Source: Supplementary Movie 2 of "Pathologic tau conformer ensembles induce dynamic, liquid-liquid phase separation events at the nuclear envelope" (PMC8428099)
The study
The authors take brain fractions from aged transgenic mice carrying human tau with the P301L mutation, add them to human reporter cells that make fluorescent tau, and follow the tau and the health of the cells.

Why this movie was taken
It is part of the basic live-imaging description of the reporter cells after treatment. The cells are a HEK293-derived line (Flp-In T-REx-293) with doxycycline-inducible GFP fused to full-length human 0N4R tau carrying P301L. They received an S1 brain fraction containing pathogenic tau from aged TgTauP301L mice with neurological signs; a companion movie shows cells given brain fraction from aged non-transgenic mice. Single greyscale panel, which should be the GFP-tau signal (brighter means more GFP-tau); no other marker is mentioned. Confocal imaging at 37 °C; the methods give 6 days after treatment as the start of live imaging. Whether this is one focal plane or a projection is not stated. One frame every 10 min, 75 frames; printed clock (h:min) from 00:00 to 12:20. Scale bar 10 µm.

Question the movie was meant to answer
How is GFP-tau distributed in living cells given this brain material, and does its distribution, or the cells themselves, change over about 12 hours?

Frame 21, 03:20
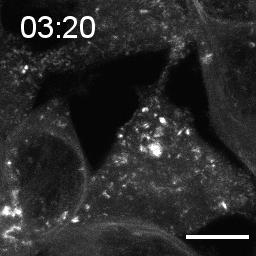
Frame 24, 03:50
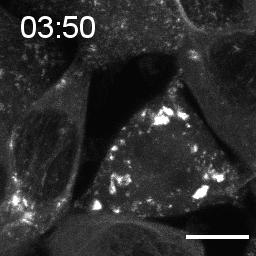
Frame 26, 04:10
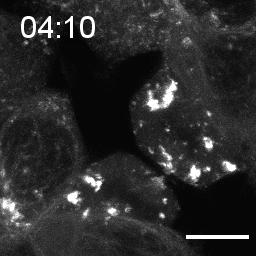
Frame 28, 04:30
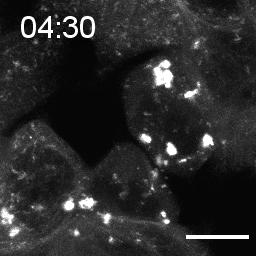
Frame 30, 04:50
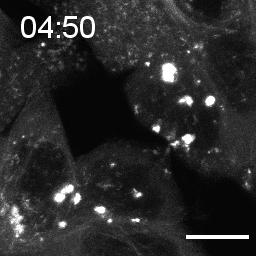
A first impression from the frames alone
Fine tau coarsens abruptly at mitotic entry and collects into large deposits. Seen: at 03:10 the cell has fine-grained cytoplasmic tau and one compact deposit. At 03:20 tau fills the nuclear space and many coarse puncta appear. By 03:50 fewer, larger deposits ring a smooth centre, and the cell divides by 04:00. By the earlier estimate, the brightest deposits rise from about 3% to 20% of the cell's in-plane signal while the total changes little. In the companion movie with non-transgenic fraction, a dividing cell keeps smooth tau. Known: interphase microtubules disassemble and many proteins are phosphorylated at mitosis. Inference: mitosis may switch already altered tau from dispersed to coarse, by freeing tau or small assemblies from microtubules, by phosphorylation, or by cytoplasmic mixing. Cell thickening could bring deposits into focus, so net new aggregation is uncertain.

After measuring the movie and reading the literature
Tau grains coarsen into clumps as cells divide
In one movie of tau-seeded cells, fine grains of fluorescent tau gave way to coarse clumps around the time the nucleus opened for cell division, clearly in one cell and less completely recorded in a second, while two dividing cells with smooth tau formed no clumps.

The tests that would settle the cause are missing: no whole-cell volume, no tubulin, DNA or phospho-tau marker, no drug, and no second seeded movie in which I noticed a grainy cell dividing. What follows is a timing result from two cells in one movie.

The timing is real. In the central cell the picture is steady to 03:10. At 03:20 the dark nucleus has filled in and bright spots have gone from 7 to 26. Over the next half hour spot area doubles again, and the share of signal in very bright pixels reaches 20.7%, from 3.7% just before, while in-plane total is roughly flat. Spot number then falls, spots enlarge, and both daughters inherit them.

A second grainy cell above is unchanged while its neighbour divides, then fills its nuclear space and coarsens two hours later. That makes 2 of 2 and argues against a global gain or focus change. Its record is weaker: the frame edge cuts it, its in-plane signal drops at entry, and its bright share rises only about 20 minutes later. A box on the left neighbour failed as a control because it rose too, probably from moving deposits.

Mitosis alone is not enough. Neither of two smooth dividing cells, one given non-transgenic brain fraction and one unaffected cell in a seeded dish, formed clumps. Pre-existing altered tau seems to be needed.

I favour consolidation of existing assemblies as interphase microtubules are dismantled, at about even odds. Elsewhere, seeded assemblies were fairly immobile on the cytoskeleton and nocodazole raised aggregation, though that also fits recruitment of freed tau. Against simple consolidation, fine texture outside the spots barely falls (0.070 to 0.065). Background later falls, so recruitment may contribute. Saturation and an unstated focal plane prevent a mass balance, and cell rounding may exaggerate the change.

The paper prints this cell in Fig. 1a as inclusion fusion and says inclusion-bearing cells can divide; the passages I read do not tie coarsening to mitotic entry. The nearest paper, PMC9934293, already shows tau aggregates starting at mitotic interchromatin granules. What remains new is the rapid coarsening of a pre-existing grain across the cell, timed to nuclear opening. The cited fusion-fission study was not retrieved. Whole-cell stacks with tubulin, and nocodazole in interphase cells, would decide the cause.

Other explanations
1. Recruitment of soluble tau, freed from microtubules or phosphorylated (about 20% as main cause). For: background outside spots later falls (45.1 at fr20, 41.6 at fr24, 25-31 in the upper daughter at fr28-30); nocodazole raised seeded aggregation; fine texture is hardly consumed. Against: 2 of 2 smooth mitoses form no puncta, so mitosis alone is insufficient. The mean outside spots cannot separate this from consolidation, because it includes both grain and soluble tau and the nuclear space refills.
2. Rounding/focus (about 20% as main cause). For: z-stacks were acquired but the displayed plane is not stated; outline shrinks 12,612 to 11,232 px (fr20-24); second cell's total falls at entry. Against: centre cell stays broad and triangular, coarsening progresses over successive frames, and daughters keep large clumps after spreading.
3. Mitotic interchromatin granules as growth sites (about 10%). For: PMC9934293 saw tau aggregates start there after envelope breakdown. Against: puncta here are many and mainly outside the former nucleus; no SRRM2 marker.
4. Global gain change, repeated frame or splice: disfavoured by the neighbour and frame checks.

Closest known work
Nearest opened: PMC9934293. Live imaging of seeded HEK293 tau biosensor cells; 66% of SRRM2-positive tau aggregates start at mitotic interchromatin granules or cytoplasmic speckles, the former appearing after envelope breakdown. So mitosis-linked tau aggregate growth is already known. Left as new: rapid coarsening of a pre-existing fine grain across the cell in full-length GFP-tau, timed to loss of nuclear exclusion.
PMC7614924 (opened): seeded assemblies on microtubules; nocodazole frees tau and raises aggregation. Bears on cause; drug, not mitosis.
PMC12934672 (opened): about 20% of cells with nuclear tau aggregates formed them after a mitosis; nuclear, not cytoplasmic.
PMC8428099 (source, opened): shows the same cell as inclusion fusion, without the mitotic timing.
PMC12562719 (abstract listing only): phospho-tau in mitosis. PMC12143881 (abstract listing only): ER aggregates cleared through mitosis, the opposite direction.
Gap: the source's reference 41 (fusion and fission of T40/P301L-GFP aggregates) was not retrieved.

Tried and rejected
Global gain or focus change: disfavoured by the flat upper neighbour. Left neighbour as control: failed, the fixed box rose too (0.08% to 2.1-2.5% spot coverage), probably from moving deposits, so it neither supports nor refutes. Mitosis alone is enough: rejected by 0 of 2 smooth mitoses. Loss of fine grain outside spots as proof of consolidation: not shown (0.070 to 0.065). Immediate bright-share jump in the second cell: not found, lagged to fr35. Movies 7, 14, 15 as repeats: no suitable mitosis noticed in sampled frames. Return of fine grain in daughters: seen by eye only.

